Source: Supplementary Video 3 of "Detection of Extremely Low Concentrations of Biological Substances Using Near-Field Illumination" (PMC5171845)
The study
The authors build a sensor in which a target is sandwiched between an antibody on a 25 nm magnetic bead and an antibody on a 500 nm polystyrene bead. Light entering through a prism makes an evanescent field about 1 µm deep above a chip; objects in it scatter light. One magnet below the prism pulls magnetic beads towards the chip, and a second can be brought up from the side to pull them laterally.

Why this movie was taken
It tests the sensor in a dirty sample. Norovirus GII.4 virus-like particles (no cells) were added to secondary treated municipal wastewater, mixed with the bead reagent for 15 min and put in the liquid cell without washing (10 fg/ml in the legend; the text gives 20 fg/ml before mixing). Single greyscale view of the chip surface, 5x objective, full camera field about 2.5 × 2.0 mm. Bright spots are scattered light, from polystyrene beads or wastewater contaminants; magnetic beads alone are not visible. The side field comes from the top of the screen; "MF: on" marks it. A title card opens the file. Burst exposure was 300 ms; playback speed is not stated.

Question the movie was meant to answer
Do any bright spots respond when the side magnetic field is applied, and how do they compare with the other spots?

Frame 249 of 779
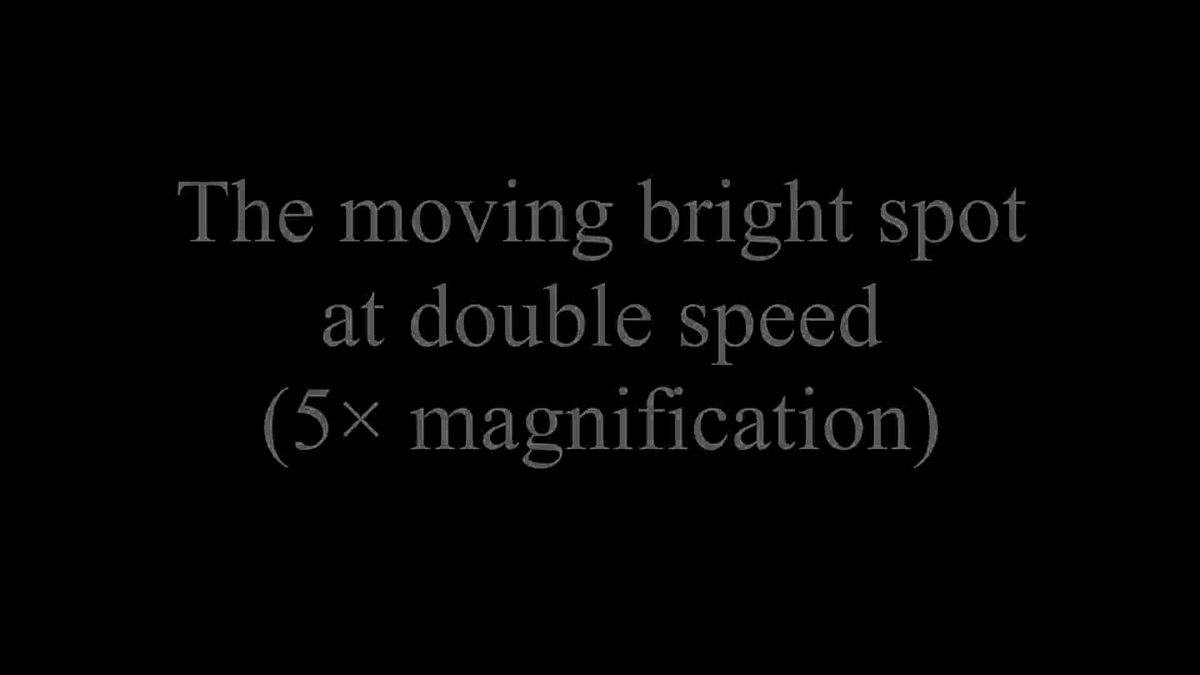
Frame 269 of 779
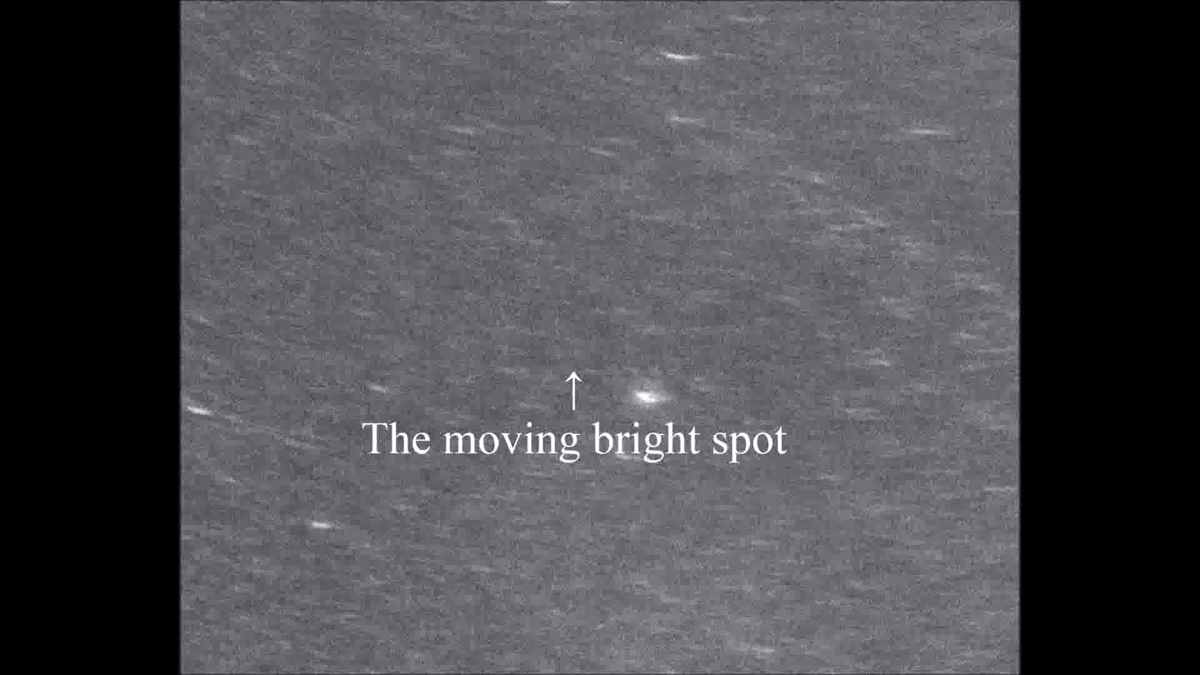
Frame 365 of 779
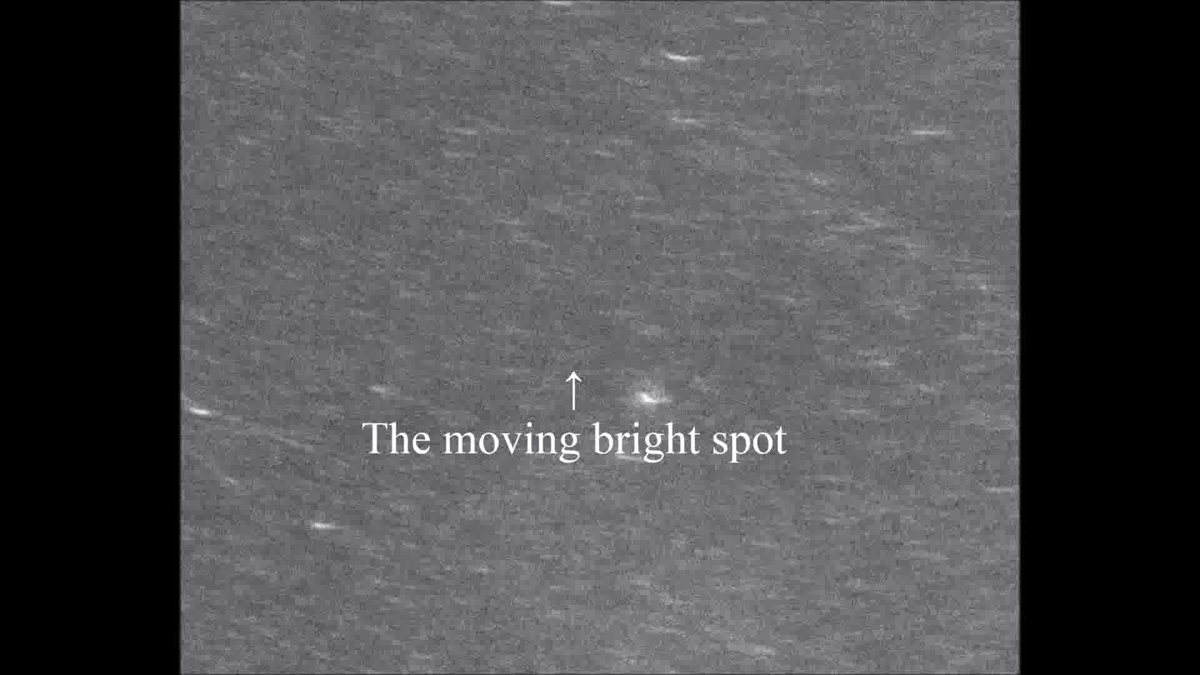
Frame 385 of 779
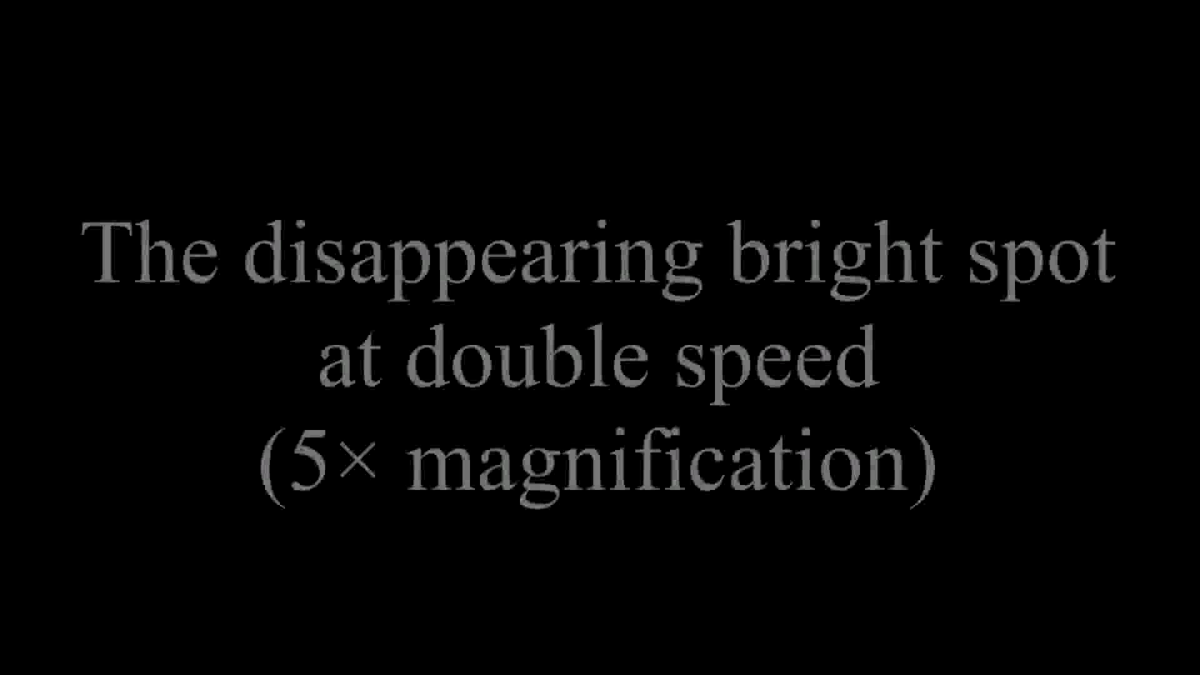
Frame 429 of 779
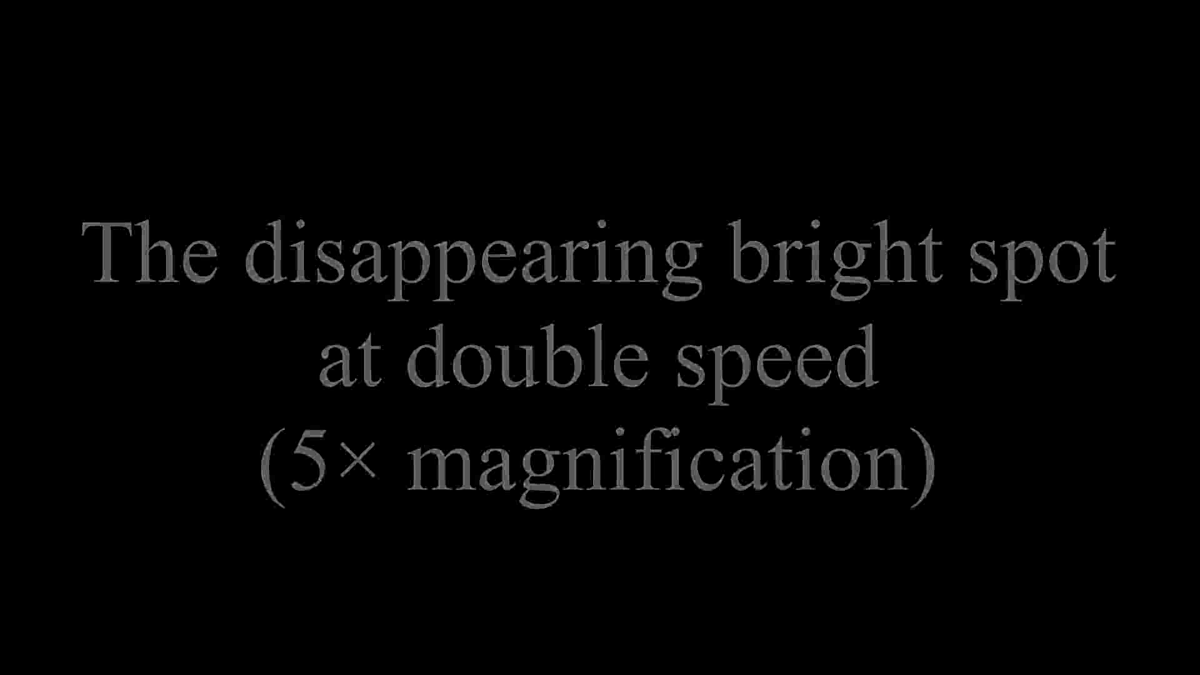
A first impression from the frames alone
An unmarked body blinks in place, possibly starting at the field switch: a candidate third, tethered responder. Seen: this site is bright at 355, absent at 365, and blinks several times without travelling. Inference: the runner is plain at 317 in this double-speed clip and about 713 in the replay, so the switch at about 675 maps to roughly 298 here, close to the first blink. The replay also has an unmarked site that starts blinking from about 689. If these are one site, blinking began with the field. A tagged body held by a flexible tether could be tilted or lifted repeatedly without travelling. Ordinary loose adhesion could look the same.

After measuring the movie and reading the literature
Unmarked flickering speck, not shown to be magnet-driven
One speck the authors did not label really does flicker in place, but its first flash slightly precedes the magnet label, at least four of 17 flickering specks were active both before and after the switch, and chance can explain its timing.

Two tests the tethered-responder claim needs cannot be run: flicker has no labelled magnet-withdrawal period to stop in, and there is no virus-free or magnet-free movie. What follows concerns one site in one recording.

The sensor separates virus-bearing bead complexes from dirt by asking which bright specks answer a side magnet. The first reader proposed an overlooked third responder that flickers instead of travelling.

The flicker is real. In the enlarged clip the site rises from about 10-16 grey levels to 40-68 in four or five bouts, far above random positions. Measured from a bright neighbour it falls on the unmarked replay site, and 3 of 3 presentations show the same sequence. They replay one recording, so this rules out an encoding artefact but is not replication.

The link to the magnet is weak. In the replay the site lights at 669-673 with the label still off; label and brightening change at 675. The clip shows the same order. A gradual magnet approach could allow a lead of one capture. If bouts fell at random, all would land after the switch 13-30% of the time.

Flicker is common. Of 17 faint flickering sites, 5 were active only before the switch, 8 only after and 4 both, in 6 and 9 captures; dropping the authors' disappearing spot leaves 4, 8 and 4. Site (94,546) is plainly bright, dark, then intermittent. Both other movies flicker before their fields, and the authors' Video 1 legend calls blinking Brownian.

One measurement goes against this. The strongest onsets number 0 before and 9 after the switch (p = 0.03, some sites repeated). Moderate ones follow observing time (8 and 20, p = 0.56), weak ones reverse, and the better-encoded clips do not repeat the excess. Heavy early compression may hide strong onsets, but disturbance by the arriving magnet remains possible.

The body was not steadily pulled: its vertical position stays within about 3 pixels over 297-355, while the labelled mover climbs about 23. The last flash, 375, is brightest and displaced about 4 um, after a darkening that may be magnet withdrawal or an edit.

Best reading: a loosely held or hovering particle entering and leaving the thin bright layer. Its identity is inferred. Opened particle-motion papers report similar brief non-specific contacts. Fig. 4 marks two signals and nothing here. A tethered responder is not excluded; I put it near 5%.

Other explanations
1. Tethered, magnet-responsive sandwich complex (the first reader's): about 6%. For: 4-5 bouts, all after or within one capture of the switch. Against: first flash precedes the label; no sustained pull; brightest flash (375) follows a spatially uniform darkening at 368-369. If that is magnet withdrawal, flicker outlasted the field; it may be a splice or lamp change, so undecided.
2. Magnet approach disturbs weakly held particles, magnetic or not (stirring, vibration): about 12%. For: 9 of 9 strongest onsets fall after the switch, from about 6 locations including (67,617), (97,549), (343,761) (p = 0.03). Against: moderate onsets follow observing time (8:20), weak ones go the other way (63:57 in 5 and 9 transitions, probably compression), and the enlarged clips do not show it. The 9 onsets repeat some sites, so p is optimistic.
3. Different particles visiting one place: about 7%. For: 4 um wander and displaced 375 flash. Against: repeated return within a few pixels.
4. Codec or illumination artefact: about 3%. For: 12-frame keyframe pumping. Against: same sequence in three encodings; static faint spots unchanged, 13.4 before and 13.2 after.

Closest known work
PMC5171845 (source, opened): nearest; its legend already assigns blinking to Brownian motion. All that is left as new is the unmarked site and its time course.
PMC6026194 (passages opened): tethered particles switch reversibly, with non-zero activity at zero target from temporary non-specific contact; differs in tracking mobility of many particles with target-free controls.
PMC9561105 (passages opened): hovering particles bind briefly, with short non-specific contacts at low target and more in plasma; closest physical analogue; optics and particle size differ.
PMC8319944 (not opened): tethered nanoparticles in an electric field.
PMC5831119 (not opened): lateral magnetic tweezers with TIRF on DNA.

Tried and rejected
Template registration of clip to full field: no stable scale, neighbour offset used instead. Low-threshold survey swamped by compression blocks; repeated with caption masks. Switch-locked surge of onsets: absent at threshold 18, present at 24 (0:9), reversed at 14, not repeated in the enlarged clips, so left open rather than rejected. Video 1 common-mode brightening at 289 made its intensities across the switch unusable; only its pre-switch flash is used. Darkening at 368-369 as magnet withdrawal: uniform and larger than the onset step, undecided.

